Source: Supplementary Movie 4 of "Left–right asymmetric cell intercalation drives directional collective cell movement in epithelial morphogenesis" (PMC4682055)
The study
In male Drosophila pupae the terminalia normally turn through a full circle. The authors film the ring of epithelium around the genitalia (the A8 tergite), alter genes in it, and model how its cells move.

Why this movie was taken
It is the myosin II RNAi counterpart of a control movie. Genotype DE-Cad::GFP; AbdB-GAL4 UAS-RedStinger/UAS-sqh dsRNA: sqh (myosin II regulatory light chain) is knocked down in the anterior part of A8. Single panel, confocal projection, 20x objective, anterior up. Grey/white is E-cadherin::GFP, outlining cell boundaries; the RedStinger nuclear marker is not evident in the frames supplied. Coloured lines are the authors' marks on boundaries they followed, classed by angle to the anterior-posterior axis: cyan -90° to 0°, magenta 0° to 90°. 26 frames, stated as every 2 min; the printed clock runs 00:00 to 00:25, about one unit per frame, so its unit is unclear. Pupal age and scale are not stated.

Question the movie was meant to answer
With myosin II reduced, do the marked boundaries change length or neighbours, and does this depend on their angle?

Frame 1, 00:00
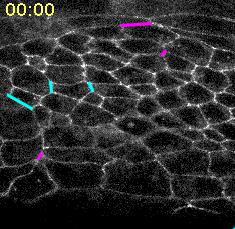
The A8 tergite is a ring of epithelium around the male genitalia, its cells joined by belts of E-cadherin that couple to cortical actin and myosin II. In normal pupae, myosin II shortens some boundaries until neighbours separate and new contacts grow. Because this remodelling is biased toward one oblique angle, the cells can slide past one another in one left-right direction, helping turn the genitalia without opening the sheet. Here the myosin regulatory light chain is knocked down in anterior A8. The test is whether boundaries still remodel, and whether their angle still matters.

At the start the sheet is intact: E-cadherin outlines closed cells, so adhesion survives the knockdown. Signal is often strongest where several cells meet. Many cells are stretched around the ring, across the anterior-posterior axis. Small cells pack the middle rows, while larger, fainter-edged cells lie posteriorly; that could reflect cell type, low apical tension or surface curvature, and no control is shown here to decide.

The followed boundaries of both angle classes range from long to very short. The two shortest, both in the 0° to 90° class, could be collapsing, newly formed or simply stalled; one frame cannot say. Myosin itself is not labelled, so the remaining level is unknown.

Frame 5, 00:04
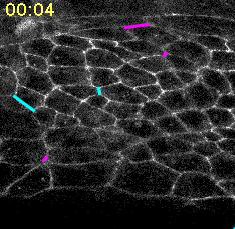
The knockdown cells can still remove a boundary. One followed contact in the -90° to 0° class, lying nearly along the anterior-posterior axis, shrinks steadily from 00:00 and has collapsed by 00:04. The two cells it joined now meet only at a bright E-cadherin-rich vertex, where the cells anterior and posterior to it have come together. This is the first half of a neighbour exchange; any new contact is still too short to resolve. E-cadherin outlines stay closed around the site, so the junction was remodelled without the cells coming apart.

Residual myosin II probably helped pull the contact in, since RNAi is rarely complete, though pulling by neighbouring cells could also close it.

The second short boundary of this class fluctuates in length but persists, and the long one changes little. In the 0° to 90° class, both very short contacts also persist, which so far favours stalling over collapse. One loss cannot establish an angle bias.

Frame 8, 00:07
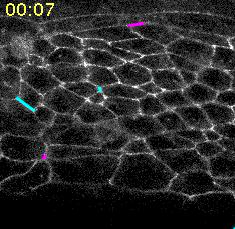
Boundary loss now occurs in both angle classes. Between 00:06 and 00:07 the very short 0° to 90° contact beside the large anterior cell disappears, leaving its neighbours at a near-point junction; whether a new contact has opened cannot be resolved. It had lingered rather than stalled. The posterior short contact of this class is also nearly a point. The long anterior one, nearly transverse to the body axis, is now about half its starting length, with most of this interval's loss by 00:05, though its faint outline makes the ends uncertain. In the -90° to 0° class, the long boundary shortens only slightly and the short one becomes very short.

So the knockdown tissue still shrinks junctions without opening gaps, probably using residual myosin or pull from neighbours, and no exclusive angle preference is evident.

Some cells also reduce their apical outlines. A small cell anterior to the 00:04 exchange site loses nearly half its apical area, and a cell bordering the large posterior cells loses about a third, both progressively. They may be constricting, perhaps before leaving the sheet, or being squeezed by neighbours. The small cell posterior to the short -90° to 0° contact narrows too, but mostly in the last step, so that could be a fluctuation.

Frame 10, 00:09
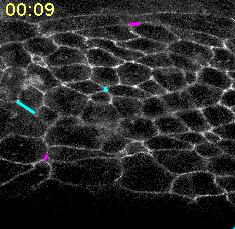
The knockdown cells keep shortening contacts, but the loss is uneven. The anterior 0° to 90° contact shrinks again, by roughly 40% and mostly between 00:07 and 00:08. Sudden shortening followed by slower change would suit pulses of residual myosin II, or tugging by neighbours, though the faint outline leaves the ends uncertain. The posterior short contact of this class lengthens at 00:08 and then shortens, so it fluctuates without resolving. In the -90° to 0° class, the short contact stays near a point without a visible exchange, and the long one nearly holds its length. Junctions of both angles can therefore still shrink, while others resist.

Two cells go on losing apical area. The small cell anterior to the 00:04 site shrinks by about 60% to a small E-cadherin-rich ring, and the cell bordering the large posterior cells loses another quarter as its outline brightens. Persistent loss with condensing E-cadherin would suit apical constriction before leaving the sheet, though squeezing or a change of depth could contribute.

The small cell beside the short contact instead widens again by about half. Its narrowing was reversible, more like a fluctuation or passive squeezing by neighbours. E-cadherin outlines show no gap opening.

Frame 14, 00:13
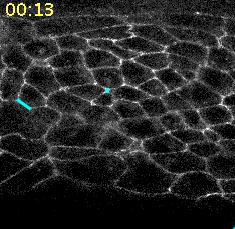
The myosin-knockdown cells finish removing two more contacts, so all three followed boundaries of the 0° to 90° class have now collapsed. The anterior one shortens gradually to 00:11 and is gone by 00:12, its four surrounding cells meeting at nearly one vertex. The posterior one closes in the same step after fluctuating. There a short edge of the opposite slant already separates the old pair by 00:13, so the cells seem to be starting the second half of a neighbour exchange. New contacts at the other sites are too short to be sure of.

The long -90° to 0° boundary loses about a fifth of its length by 00:11 and little more, while the short one lingers near a point. With one of three lost in this class, the tally leans toward 0° to 90°, but so few contacts, starting at different lengths, cannot establish a bias.

The small cell anterior to the 00:04 site, a full outline at the start, fades from a ring to a faint E-cadherin smear as larger neighbours close around it without a gap. It may have constricted its apex to leave the sheet, though a shift in depth could also hide it. The cell bordering the large posterior cells continues the same way, losing over a third of its remaining apical area by 00:12.

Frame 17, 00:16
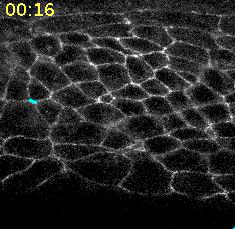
The knockdown cells remove another contact, now in the -90° to 0° class, and this weakens the lean toward 0° to 90°. The short contact that lingered near a point persists to 00:15 and has collapsed by 00:16. The two cells it joined now touch only at a vertex, brought together with the anterior cell and the small posterior cell; a new edge between those two is not yet resolvable. The long boundary of this class shortens steadily by nearly half and turns more transverse. Two of three are therefore lost here, against three of three, so angle does not prevent a junction from shrinking.

Replacement contacts grow at earlier sites. At the posterior 0° to 90° site the new edge has reached about the length of the one it replaces, with the opposite slant, and a shorter one appears beside the large anterior cell. The knockdown cells can therefore complete an exchange, not only begin one.

The small cell just posterior to the newly lost contact shrinks its apex by more than half to an E-cadherin-rich ring, which could have helped remove the contact; it narrowed before and recovered, so departure is uncertain. The cell bordering the large posterior cells is now a tiny bright outline. Residual myosin II could drive both, but compression by neighbours could also.

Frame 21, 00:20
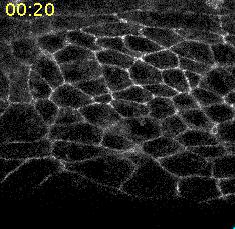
The knockdown cells lose their last followed contact, so angle does not decide whether a boundary can shrink here. The long -90° to 0° boundary is a stub at 00:16 and gone by 00:17, making three of three lost in each class. Its four cells still meet at almost a single vertex at 00:20, so this exchange is not yet finished.

Elsewhere replacement contacts are growing. Beside the large anterior cell, the new edge exceeds the starting length of the contact it replaced by 00:18, with the opposite slant. An unmarked near-axial edge at its anterior end collapses to a four-way vertex in the same step, as if exchanges follow one another. The posterior 0° to 90° site keeps its new edge, the anterior one probably opens a longer one from 00:17, and a short transverse edge holds at the 00:04 site. In the middle rows, another near-axial edge roughly doubles as one of its cells rounds up and the cell posterior to them flattens. Residual myosin II and pull from neighbours probably share this work; the movie cannot separate them.

The small cell beside the 00:16 site re-expands its apex from 00:17, so its constriction was reversible. The cell bordering the large posterior cells does not: its outline condenses into an E-cadherin patch by 00:20, with no gap opening.

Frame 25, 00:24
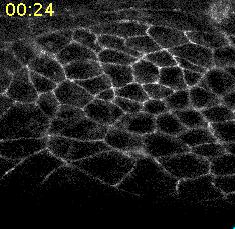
The knockdown cells now finish the exchange at the long -90° to 0° site. From 00:21 to 00:22 the four-way vertex opens into a new, nearly axial edge joining the cells that had been kept apart, and it persists to 00:24 at about a quarter of the lost boundary's starting length. It took about four to five clock units after collapse to appear, so resolution can be delayed here as well as incomplete. Beside the large anterior cell, a short transverse edge may also be opening where the second contact collapsed.

The tissue also seems to close over a nearly vanished apex while staying sealed. At 00:20 a tiny, E-cadherin-rich ring sits at a corner between full-sized cells, posterior to the middle rows. It blurs over 00:21 and 00:22, and by 00:24 only a bright shared edge joins its neighbours. This is probably the end of a cell's departure from the epithelium, though a membrane fold or a change of focus could look similar and its fate below the surface is not visible. Residual myosin in the cell or its neighbours could drive the closure.

Other apices fluctuate. The small cell beside the 00:16 site stays narrow to 00:23, then widens by 00:24. Another middle-row cell loses over a third of its apical area, almost all in the last step, so a lasting constriction cannot yet be claimed.

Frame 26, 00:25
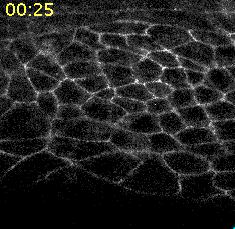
The knockdown sheet shifts as a connected epithelium over this last step. Middle-row and posterior cells on one side of the field move a short way around the ring while those on the other side hardly move, and several cells between them stretch across the anterior-posterior axis. E-cadherin outlines stay closed, so junctions transmit this strain with myosin II reduced. One step cannot separate active sliding from a pull by neighbouring or underlying tissue, or from body movement.

At the 00:16 site, a short edge now separates the two old partners and joins the anterior cell to the small posterior one. This looks like the start of the last missing replacement contact, though it rests on one frame. A near-axial edge beside the rounded middle-row cell shortens by about a fifth, too little to count as remodelling. The small apices persist, and no ring reappears where a cell seemed to leave, which fits departure without proving it.

Overall, contacts of both angle classes collapse here, and replacement contacts are visible, or probably visible, at all six followed sites. Knockdown therefore has not blocked neighbour exchange itself. Whether it slows remodelling or weakens its angle bias cannot be judged from so few junctions in one animal.

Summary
The A8 ring can move only if its cells trade neighbours while staying attached. E-cadherin belts hold them together, and in normal pupae myosin II concentrates on right-oblique contacts, where most remodelling occurs [PMC5516087, PMC5891590]. Here, with myosin regulatory light chain knocked down, the sheet stays sealed and still remodels. Followed contacts collapse by 00:04, 00:07, two by 00:12, then 00:16 and 00:17, some steadily and some after lingering.

Replacement contacts follow, at uneven speed. One opens at the posterior 0° to 90° site by 00:13, another beside the large anterior cell by 00:16 to 00:18, and one at the 00:17 site by 00:22; the others are shorter, fainter or late. Yet the tissue hardly travels. In the control movie, followed boundaries move about one and a half to three cell lengths around the ring by 00:15; here none moves more than about half to two thirds of one, if both are at the same scale. Residual myosin II and pulling by neighbours could both drive the remaining exchanges; neither was measured.

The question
Partly. Marked boundaries shorten and vanish: three of three in each angle class (00:00, 00:07, 00:13, 00:20). Neighbours change too: all three 0° to 90° contacts are replaced by edges of the opposite slant, the anterior one less certainly. The 00:04 and 00:17 sites gain short new edges, and the 00:16 site probably does at 00:25.

Angle does not decide whether a contact can collapse. The control movie marks ten contacts, seven of them 0° to 90°, and all vanish by 00:20. Three against three here fits a weaker bias, but the counts are small, and contacts may have been marked because they vanished. All junctions in several animals need scoring.

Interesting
1. Exchange without much travel. Cells still swap neighbours but slide far less than in the control. If exchanges on both slants are equally common, their displacements may cancel. Fairly sure of the reduced travel in this pair of movies, unsure of the reason; age, field and scale could differ. Test by scoring every exchange and tracking cells in matched animals.

2. Some cells may leave the sheet. Three apices shrink progressively: one anterior to the 00:04 site (a smear by 00:13), one bordering the large posterior cells (a bright patch by 00:20) and one posterior to the middle rows (a ring at 00:20, absent at 00:25). This could be extrusion or death, and could help neighbours rearrange. Fairly sure of apical loss, unsure of fate. Test with deep z-stacks, a caspase reporter and p35.

3. The small cell beside the 00:16 contact narrows repeatedly, then reopens. Without enough myosin II, constriction may fail to ratchet, or neighbours may squeeze it passively. Sure of the fluctuation, unsure of its cause. Test with tagged myosin, laser cuts and the control.

